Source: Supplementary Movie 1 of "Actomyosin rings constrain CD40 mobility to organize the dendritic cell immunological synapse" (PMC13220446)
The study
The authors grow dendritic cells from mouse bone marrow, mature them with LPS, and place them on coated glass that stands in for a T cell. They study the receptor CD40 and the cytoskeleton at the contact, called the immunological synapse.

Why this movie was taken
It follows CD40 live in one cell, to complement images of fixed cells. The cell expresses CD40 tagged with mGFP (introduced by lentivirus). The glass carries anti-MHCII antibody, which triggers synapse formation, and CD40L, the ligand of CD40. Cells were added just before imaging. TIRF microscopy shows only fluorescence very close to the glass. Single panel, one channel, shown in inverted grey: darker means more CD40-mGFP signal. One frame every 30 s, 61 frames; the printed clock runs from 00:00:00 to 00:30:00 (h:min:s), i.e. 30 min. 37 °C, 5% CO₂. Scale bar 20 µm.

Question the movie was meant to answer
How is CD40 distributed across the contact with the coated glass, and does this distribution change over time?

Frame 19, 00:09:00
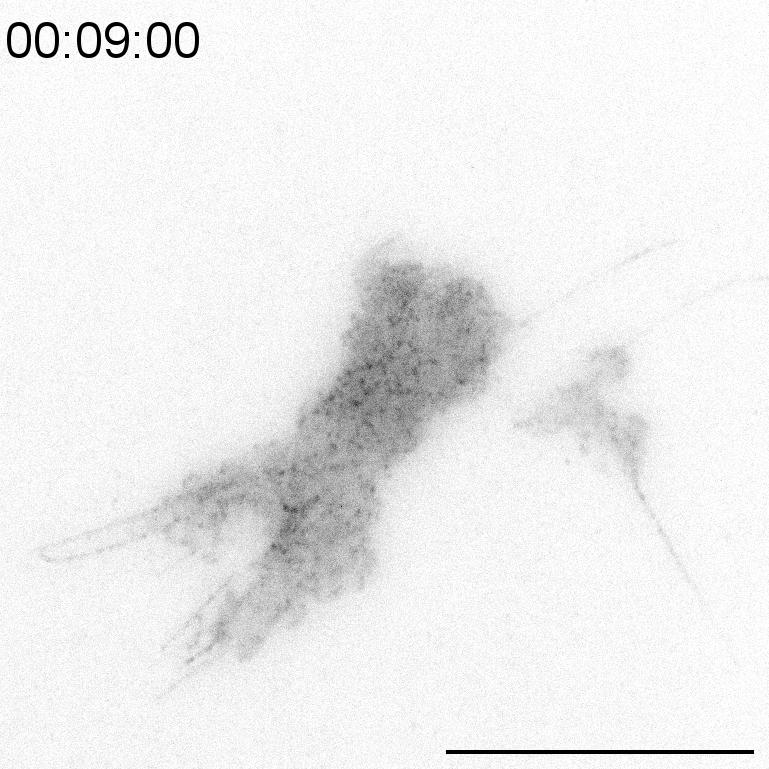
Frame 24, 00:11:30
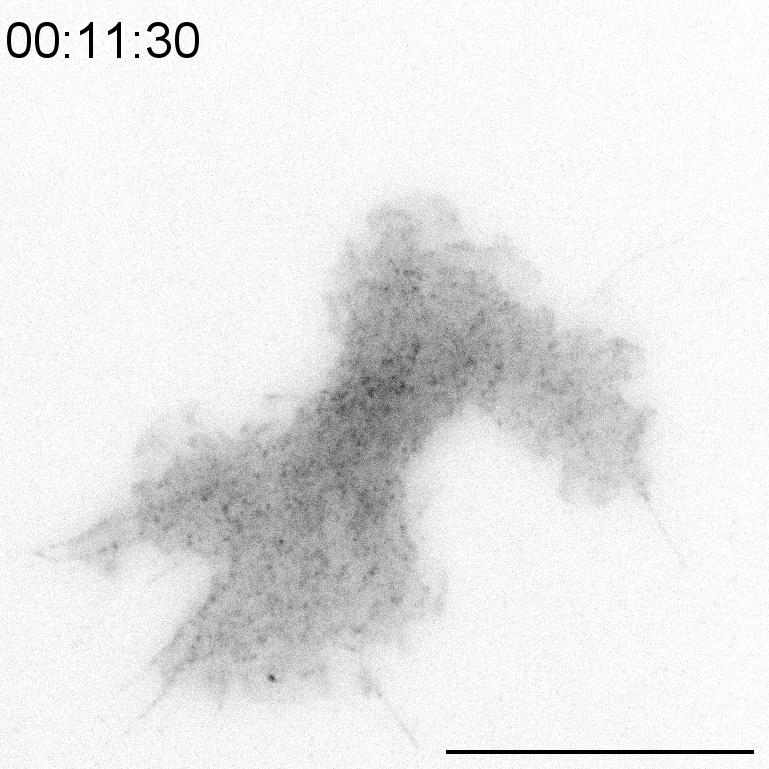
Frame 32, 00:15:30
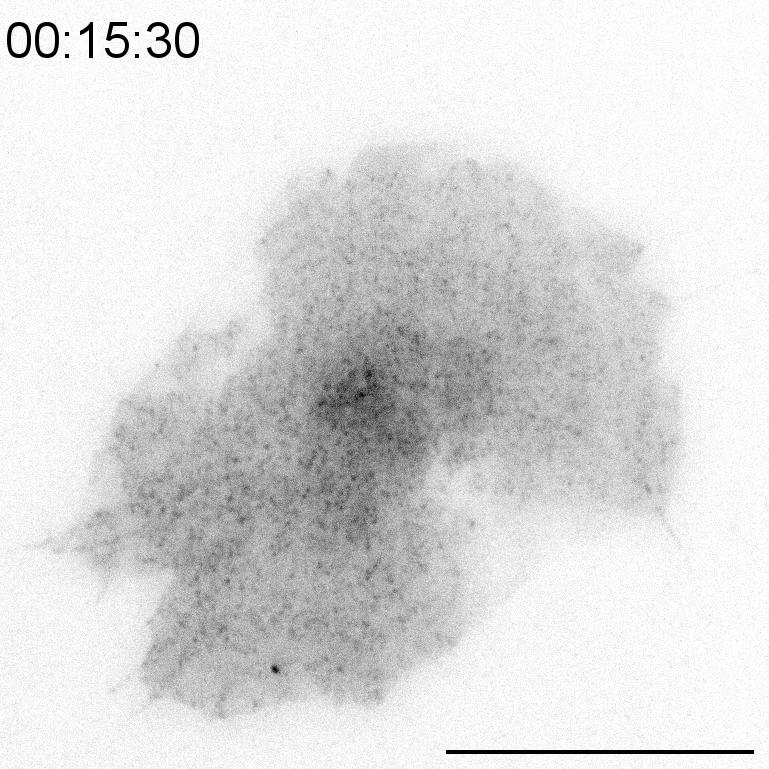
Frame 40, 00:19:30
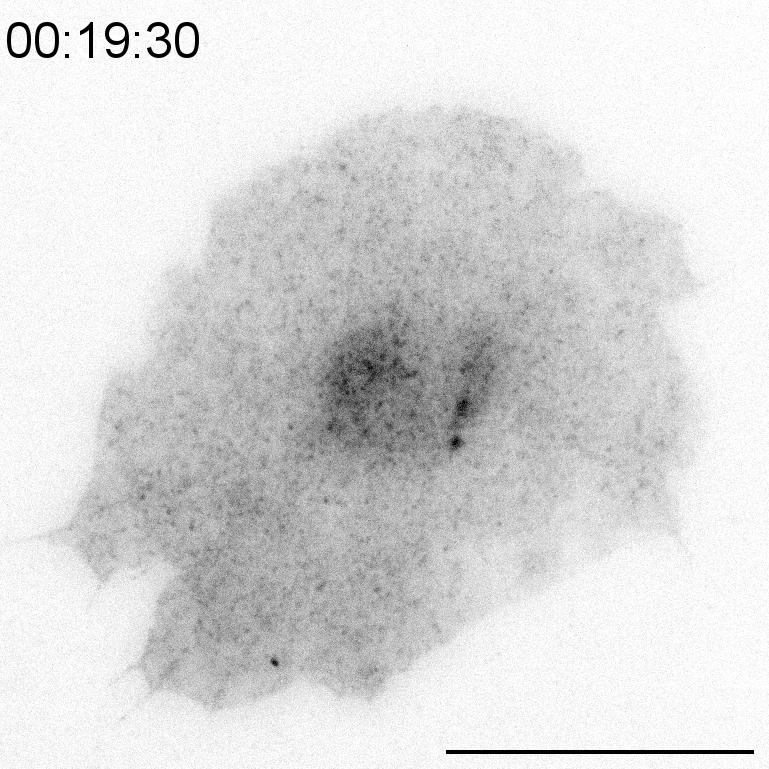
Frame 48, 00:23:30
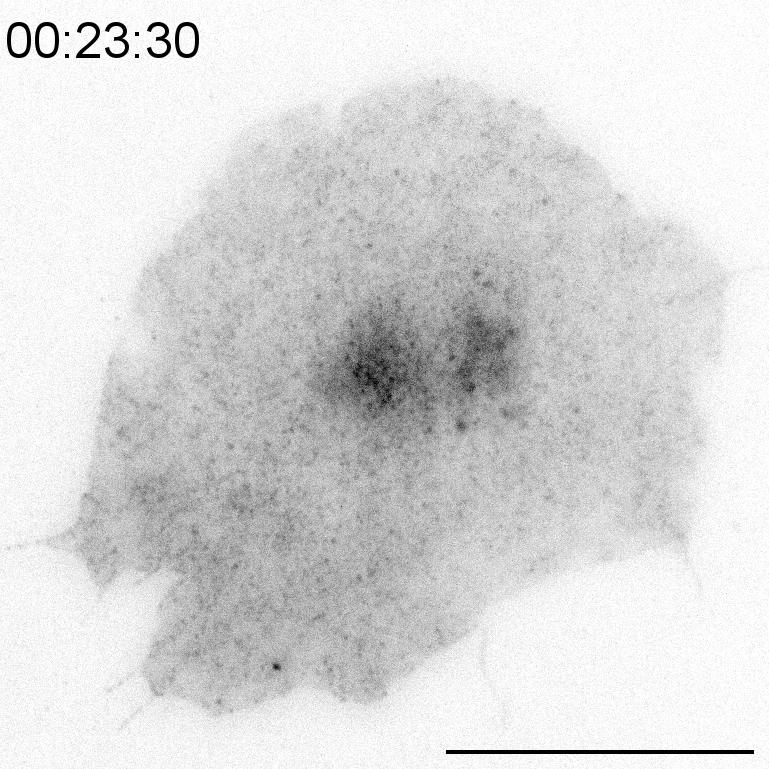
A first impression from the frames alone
The second CD40 domain forms along the seam left by bay closure. Seen: between 10:00 and 15:30 the apex of the lower bay retreats along the right side of the body contact as the side arm merges with it. A small CD40 punctum marks the apex at 15:00-16:00. At 19:00-19:30 the streak appears along approximately this same line, and its round end spot lies within about 1 µm of the apex punctum. Inference: closure may leave a membrane fold, a trapped internalising pocket or a retained edge structure that later gathers CD40, so contact history rather than geometry alone would place the second domain. The notes did not link the two.

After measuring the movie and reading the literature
Second CD40 patch mostly misses the closed gap
In the one dendritic cell filmed while spreading, a second patch of the receptor CD40 sharpened beside the site of a closed gap, but about two thirds of the patch lay on membrane attached long before the gap closed, and whether closure caused any of it is untested.

First, what cannot be tested. This is one streak in one cell with two bays; no other opened movie shows landing (0 of 3), and no membrane, actin or depth channel exists. Cause and mechanism are therefore inference.

The first reader proposed that the second CD40 domain forms along the seam left by bay closure. The pieces are real. The bay apex retreats, a punctum marks its rim at 15:00 and 16:00, and a streak with a round end spot appears at 19:00-19:30, 0.3-0.9 µm from that punctum. The spot also sits on membrane that touched down late, at frames 29-30.

The whole domain does not fit. About 65% of streak pixels were in contact by frame 20 and only about 13% arrived around closure. The region was already raised at 12:00 (1.35 times the cell median) with the bay open. The punctum's site is unremarkable in frames 34-37, and a chance punctum within 1 µm has probability 0.08-0.09 per frame. The upper-left bay and the later-closing part of the lower bay acquire no domain, though both are farther from the cell centre.

Several measurements cut the other way. The lower streak is 0.48 µm from the edges of frames 20 and 22, although 64% of rotated copies fit some outline as well. Apex offset depends on the edge level: 1.0-2.7 µm at 30%, but about 0.6-0.8 µm in 5 of 10 frames at 50% (second set recalculated). It neither proves nor refutes the claim. Nor was the early domain maintained: its local contrast almost vanished at frame 34, and it was not brighter than the gap beside it until frame 40. High CD40 on old contact is confounded with central position.

My preferred reading, about 60%, is the paper's central CD40L-driven accumulation, here irregular and two-lobed. Abrupt sharpening of the tip leaves room for a vesicle, or for a small fold at the old apex. The paper shows this cell with two domains at 20 min in Fig 2D but describes a stable central cluster. The nearest other paper opened, PMC6663088, shows irregular, holed IgE-receptor patches. What remains new is small: one CD40 patch that becomes two-lobed, with its tip near a closed bay.

One lead: a fixed blebbistatin-treated cell shows a zig-zag ICAM-1 line ending inside the cell (Sup Fig 6D), possibly a self-contact seam, of unknown history. Contact history as cause of the domain is not supported; for its lower tip it is only not excluded.

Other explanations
(1) Seam memory for the whole domain, about 8%; for the lower tip only, about 12% more. For: spot 0.3-0.9 µm from the punctum; end spot on late contact; lower streak 0.48 µm from old edges; apex within 0.6-0.8 µm in 5 of 10 frames at the 50% level; a bright zig-zag ICAM-1 line ending inside a blebbistatin-treated cell (Sup Fig 6D) may be such a seam, or a fold or another cell's edge. Against: signal at that site unremarkable in frames 34-37; 65% of the streak is on old contact; later-closing parts of the lower bay are 0.52-0.77x cell median with maximum contrast 11 v 59 in the streak; the upper-left bay closes at 0.60-0.86x with maximum contrast 9. Caveats: these controls are 1 other bay and 1 other stretch, farther from the centre, and some late pixels may not be fully attached.
(2) Vesicle, internalising pocket or recycling compartment entering the TIRF layer, about 14%. For: abrupt onset, round shape, apparent displacement; the paper notes an intracellular CD40 pool. Against: no marker; untested.
(3) Membrane topography under the cell body, about 5%. Against: CD40 enrichment in the paper needs CD40L. No membrane channel here.
(4) Focus, drift or display artefact, about 1%: the outer-cell reference stays 0.90-0.98x while the right lobe rises.

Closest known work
Nearest opened besides the source: PMC6663088 (passages). IgE receptor in RBL cells on a bilayer forms patches of varied size and shape, with holes that still contain membrane, changing shape over time. Same: irregular, holed receptor patch in an immune-type contact. Differs: receptor, cell, mobile ligand, no bay closure. Left as new: only that CD40 in one dendritic cell becomes two-lobed, with a tip near a closed bay.
PMC13220446 (source, opened): same cell and central cluster; no mention of two domains or contact history.
PMC2912367 (passages): imposed substrate barriers confine TCR clusters; no contact-history effect.
Not opened: PMC5404712, PMC12804990.
Searches for seams, self-contact or gap closure found no match in titles and openings; that is not proof of absence.

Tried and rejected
Outline overlay with rotation null: no alignment beyond chance, though the lower streak is close to frame 20-22 edges. Arrival map: streak spans frames 7-31; median tangent differs from the streak by about 33°. Punctum persistence: lost in frames 34-37. Punctum chance: 0.08-0.09 per frame, not decisive. Apex offset: threshold dependent, so not used as a refutation. The 30-unit contour apex jumped to the outer cell edge in frames 20-26 and was discarded. Upper-left bay and rest of lower bay: no domain, while the same contrast measure finds the streak (59 v 9-11). Side-arm junction: for y 320-350 the dimmest gap was at x 562-596 in frames 19-20, far right of the streak. Not run: old central contact excluding the domains themselves; landing movies; membrane or actin channel.

